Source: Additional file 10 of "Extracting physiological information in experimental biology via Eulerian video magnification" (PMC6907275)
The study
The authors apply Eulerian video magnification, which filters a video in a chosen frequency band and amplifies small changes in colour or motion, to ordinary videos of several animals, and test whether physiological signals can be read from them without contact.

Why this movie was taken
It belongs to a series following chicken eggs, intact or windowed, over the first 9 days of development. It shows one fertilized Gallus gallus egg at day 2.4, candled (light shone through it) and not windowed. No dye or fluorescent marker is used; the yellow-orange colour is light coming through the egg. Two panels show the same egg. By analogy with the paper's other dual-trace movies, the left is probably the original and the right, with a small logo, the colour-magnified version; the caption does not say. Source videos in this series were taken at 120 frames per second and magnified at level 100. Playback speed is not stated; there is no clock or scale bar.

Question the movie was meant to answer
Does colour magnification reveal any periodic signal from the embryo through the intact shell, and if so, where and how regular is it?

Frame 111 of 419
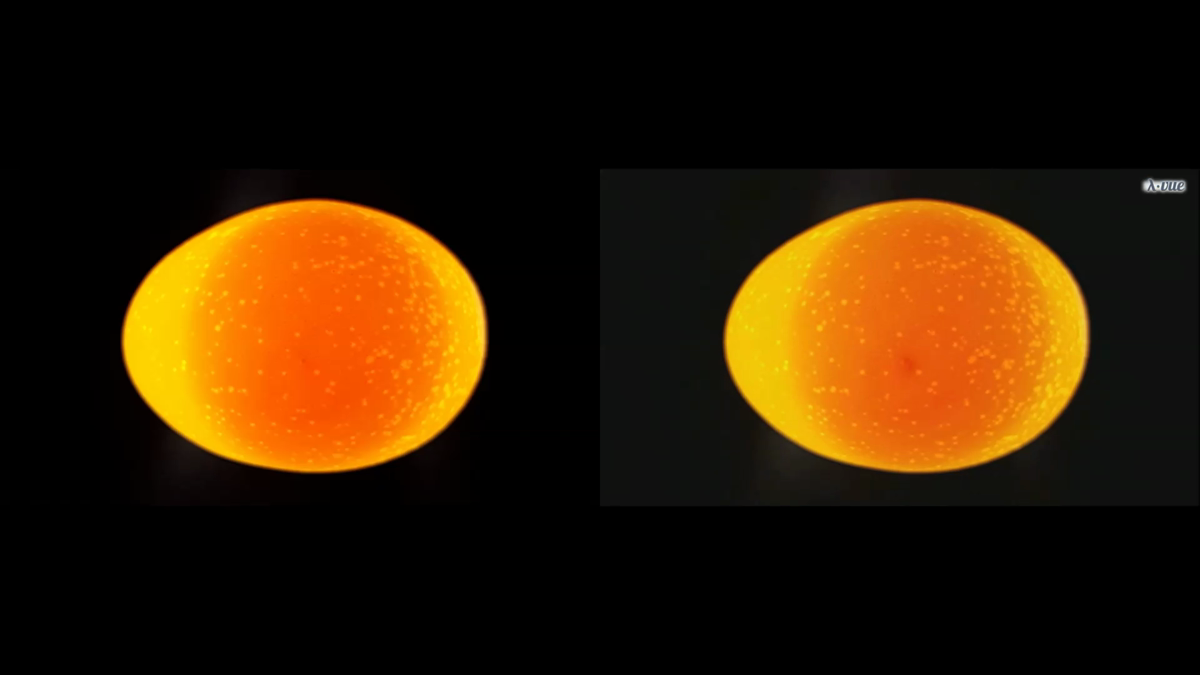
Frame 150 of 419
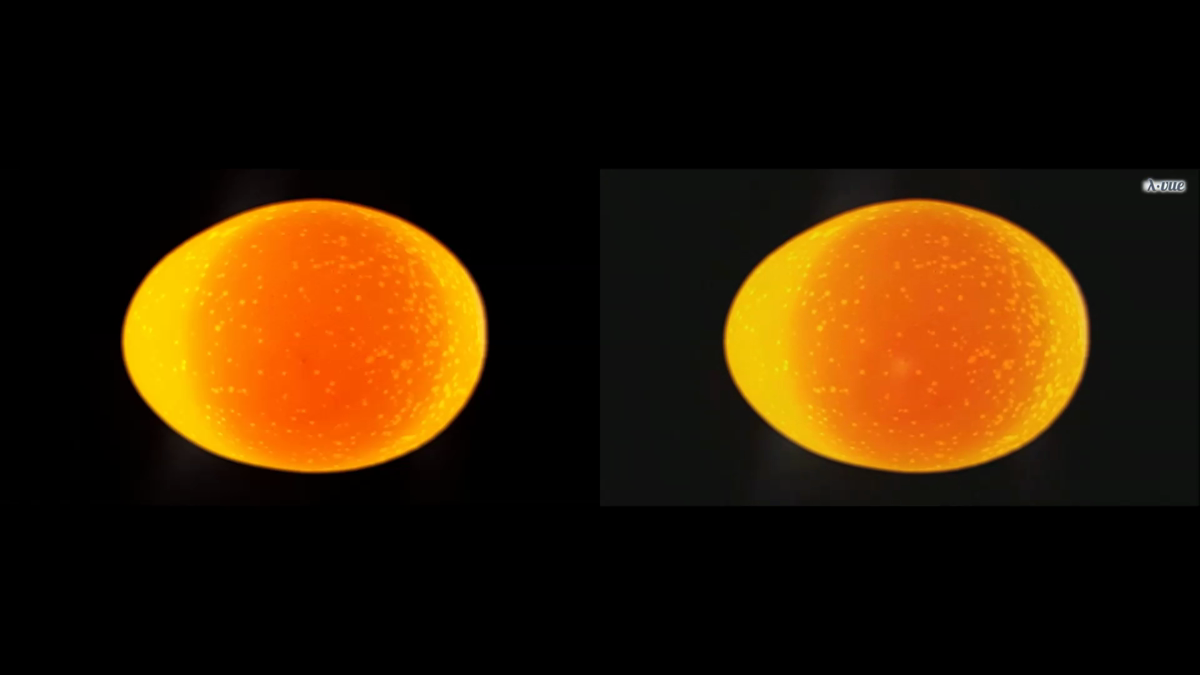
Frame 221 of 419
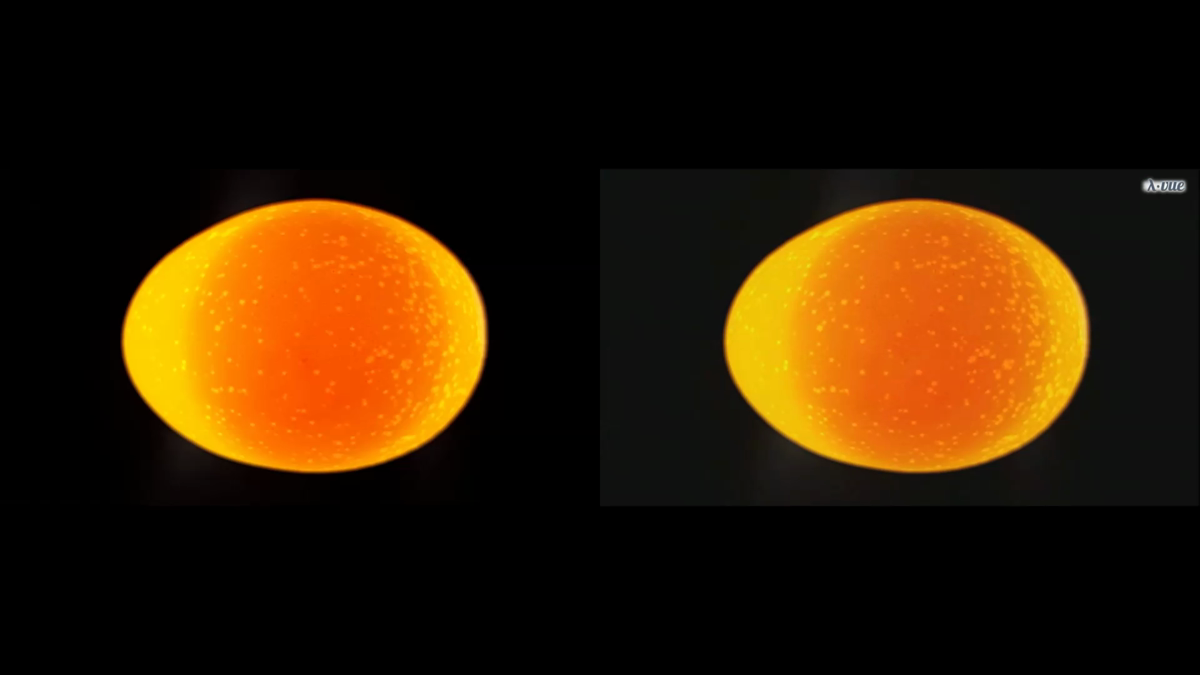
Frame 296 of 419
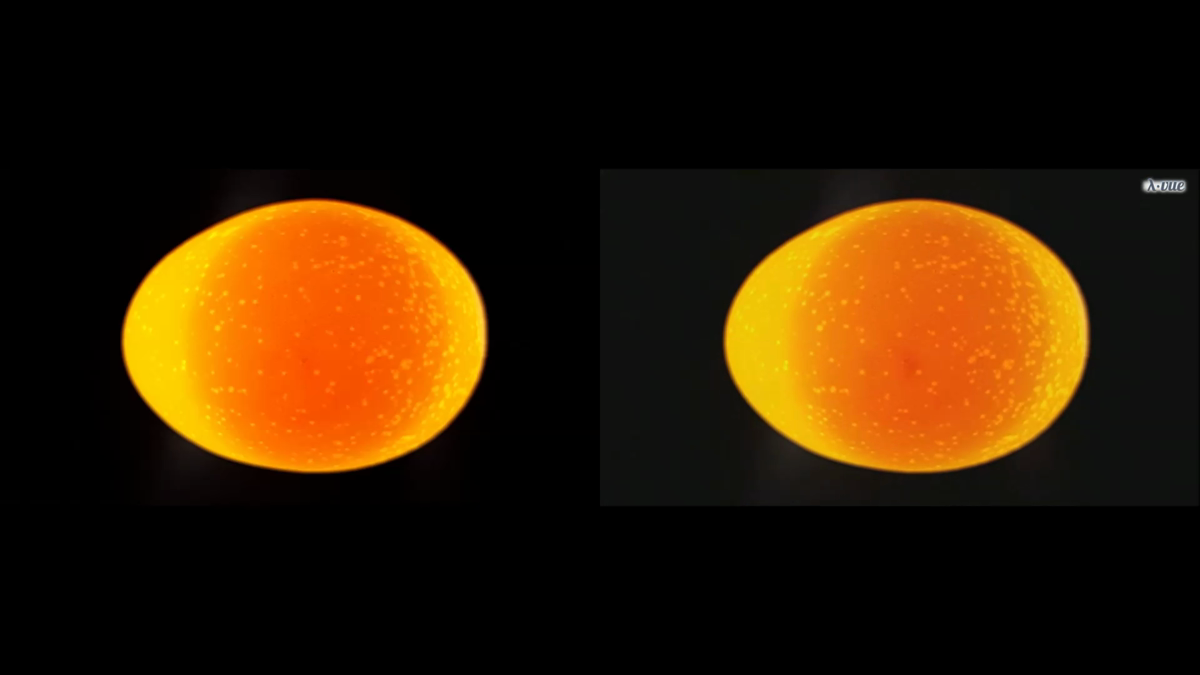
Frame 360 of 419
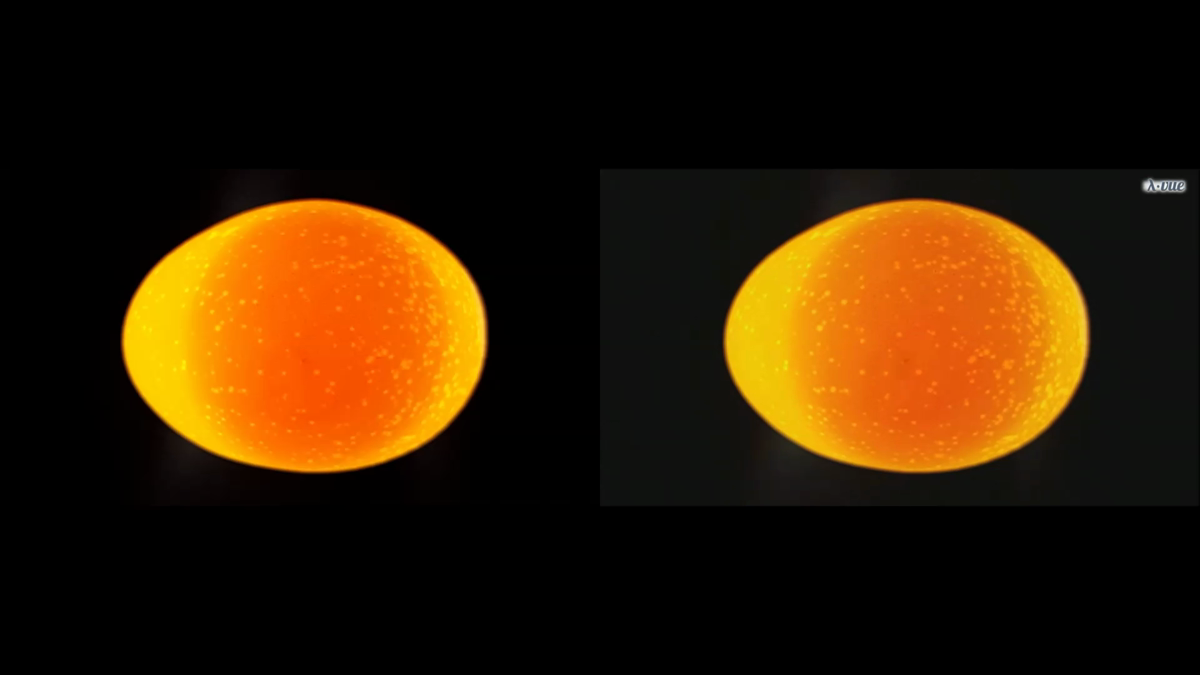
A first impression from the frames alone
The pulse crosses the spot from pointed to blunt side: travelling contraction or a rocking heart. Seen: paling begins on the pointed-end side while a dark remnant stays toward the blunt end (111, 215, 239, 296). The slow apparent beat in frames 180-263 shows the same order. The notes put the delay near 1.5 frames, about 0.05 s at 30 frames per second. Known: the ventricular tube contracts as a travelling wave (PMC6463132). Inference: blood may leave one part of the looped heart before another. The notes do not consider another explanation: a fixed absorber rocked by each beat adds opposite signals on its two sides, and combined with a volume pulse this also gives a phase gradient.

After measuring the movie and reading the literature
Two sides of embryo heartbeat out of step
In one video of a day-2.4 chicken egg with its shell intact, the magnified heartbeat spot darkens and pales about 0.07 seconds later on its blunt-end side than on its pointed-end side in 28 of 28 beats measured; the cause is untested and may be two parts of the heart filling in turn or the heart shifting as it beats.

The magnified panel shows one reddish spot, the embryo's heart, darkening and paling 2.6 times a second (period 11.5 frames, steady), close to the paper's 2.55 Hz. The first reader noticed that paling starts on the pointed-end side while darkness lingers toward the blunt end. That is real. It is plain in single frames, and simple crossing times put the right flank 2.1-2.2 frames, about 0.07 s, behind the left in 28 of 28 beats, for both paling and darkening. The 'slow beat' in frames 180-263 only reflects looking at every twelfth frame of an 11.5-frame rhythm.

What causes the delay could not be decided. The unmagnified panel is frozen by compression, the heart was not imaged directly, and this is the only chick egg available.

Compression does not explain the main delay: independently coded keyframes alone give 1.8 frames, and five other offsets 1.9-2.1. Controls on other movies were mixed. The axolotl aorta gave the reported direction but an uneven, smaller delay, and filter width left strong phases unchanged but moved weak ones. The largest lags, 3.6 frames at the faint right edge, therefore deserve less trust than the 2-frame flank delay.

The delay is not an even ramp. Left and centre beat together, and the right edge falls behind. Some lag also appears at the upper edge, where the signal is weak, and the right-side lag grows slightly during the film. A linear travelling phase leaves more error (rms 1.05) than a strong source plus a weaker later one (0.71-0.75). The reader's alternative, a mark rocked by each beat, stays alive. A dark mark does lie in the spot. Rocking that measured mark fits worse (1.07 or more), but a mark placed freely fits as well as two sources (0.74). At one frequency, two overlapping blurred sources and one shifting source look nearly the same, and all fits leave error above noise.

I lean toward sequential filling of two heart regions (about 0.5), because at this stage the outflow tract is known to swell as the ventricle ejects and the ventricular tube to contract as a wave. That is inference, as is which region is which.

The paper reports rate only. Its deviation map has no timing, its trace pools the spot, and its scan line runs across the delay. Its use of phase delay is limited to vessels. What is left as new is a two-sided delay in one heart seen through an intact shell. The nine other intact eggs, at 120 frames per second, would test it.

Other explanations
1) Rocking or displacement of an absorber plus a uniform pulse, about 0.32. For: a dark static mark lies in the spot (about -9 green counts at dx +1, dy -5); if magnification is 100, a few hundredths of a pixel would suffice (inference); a freely placed mark fits as well as two sources. Against: the measured mark, blurred 0-9 px, fits worse (rms 1.07-1.38; fewer free parameters), and quadrature lobes are unequal (+1.6 left, -5.3 right; the ratio depends on the reference phase). A rocking whole heart is open.
2) Smooth travelling contraction in pure form, about 0.08. Linear ramp rms 1.05 and misses the flat left side. Scatter blur could hide a real wave.
3) Spot tail mixed with the near-antiphase surround, about 0.08. This may explain the upper-edge lag, where amplitude is low. It cannot easily explain the right: in-phase plus near-antiphase light gives little signal at a third of a cycle, yet quadrature there is 3-5 counts.
4) Compression or filter artefact, about 0.02 for the main delay: same at all keyframe offsets, and one temporal filter applied to all pixels makes no spatial delay. Magnification itself may distort the weak far-right values; a different pyramid level could not be tried.
5) Whole-egg wobble: the rim moves 0.056 px in x at the beat in the magnified panel (about 3 times neighbouring frequencies), pore texture only 0.005 px, too little to give several counts in the spot. Not pursued further.

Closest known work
Nearest opened: PMC6907275 (source): same egg and same movie, heart rate only; it already uses phase delay in magnified video, but between points on vessels. Left as new: a delay between two sides of one embryonic heart spot through an intact shell, in one egg, cause unknown.
Nearest biology opened: PMC3402486 (passages): OCT of HH18 chick outflow tract, expands as the ventricle ejects and closes proximal to distal; same stage and about 2.5 Hz, but opened egg.
PMC6463132 (opened passages): review; ventricular tube contracts as a travelling wave from inflow to outflow.
PMC6891743 (opened passages): smartphone video of intact eggs, one trace averaged over the whole image.
PMC7472362 (opened passages): photodiode heart rate in incubated eggs; no spatial information in the passages read; cites Youssef 2014 (video heart rate), which I did not open.
PMC3576344 (abstract only): amplitude and phase maps of pulsation in skin.
No phase map within the embryonic heart through an intact shell appeared in 6 searches.

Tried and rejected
Two early crops were off the spot; nothing from them is used. The first keyframe test used a bad threshold (2 frames) and was redone. An unbounded two-source fit collapsed into two huge opposed blobs. The unmagnified panel is frozen.
Controls: MOESM8 axolotl aorta: lag 14.2 frames at x 450 to about 15.6 beyond x 900, the reported direction, about 47 ms against the paper's 71 ms over its own points, but not monotone (15.1 at x 270), so only partial support. MOESM2: strong gill signals agree between wide and narrow filters to 0.01 cycle, but 3 of the 8 points, all weak, differ by 0.12-0.17 cycle. MOESM12 mouse: no isolated heart spot.

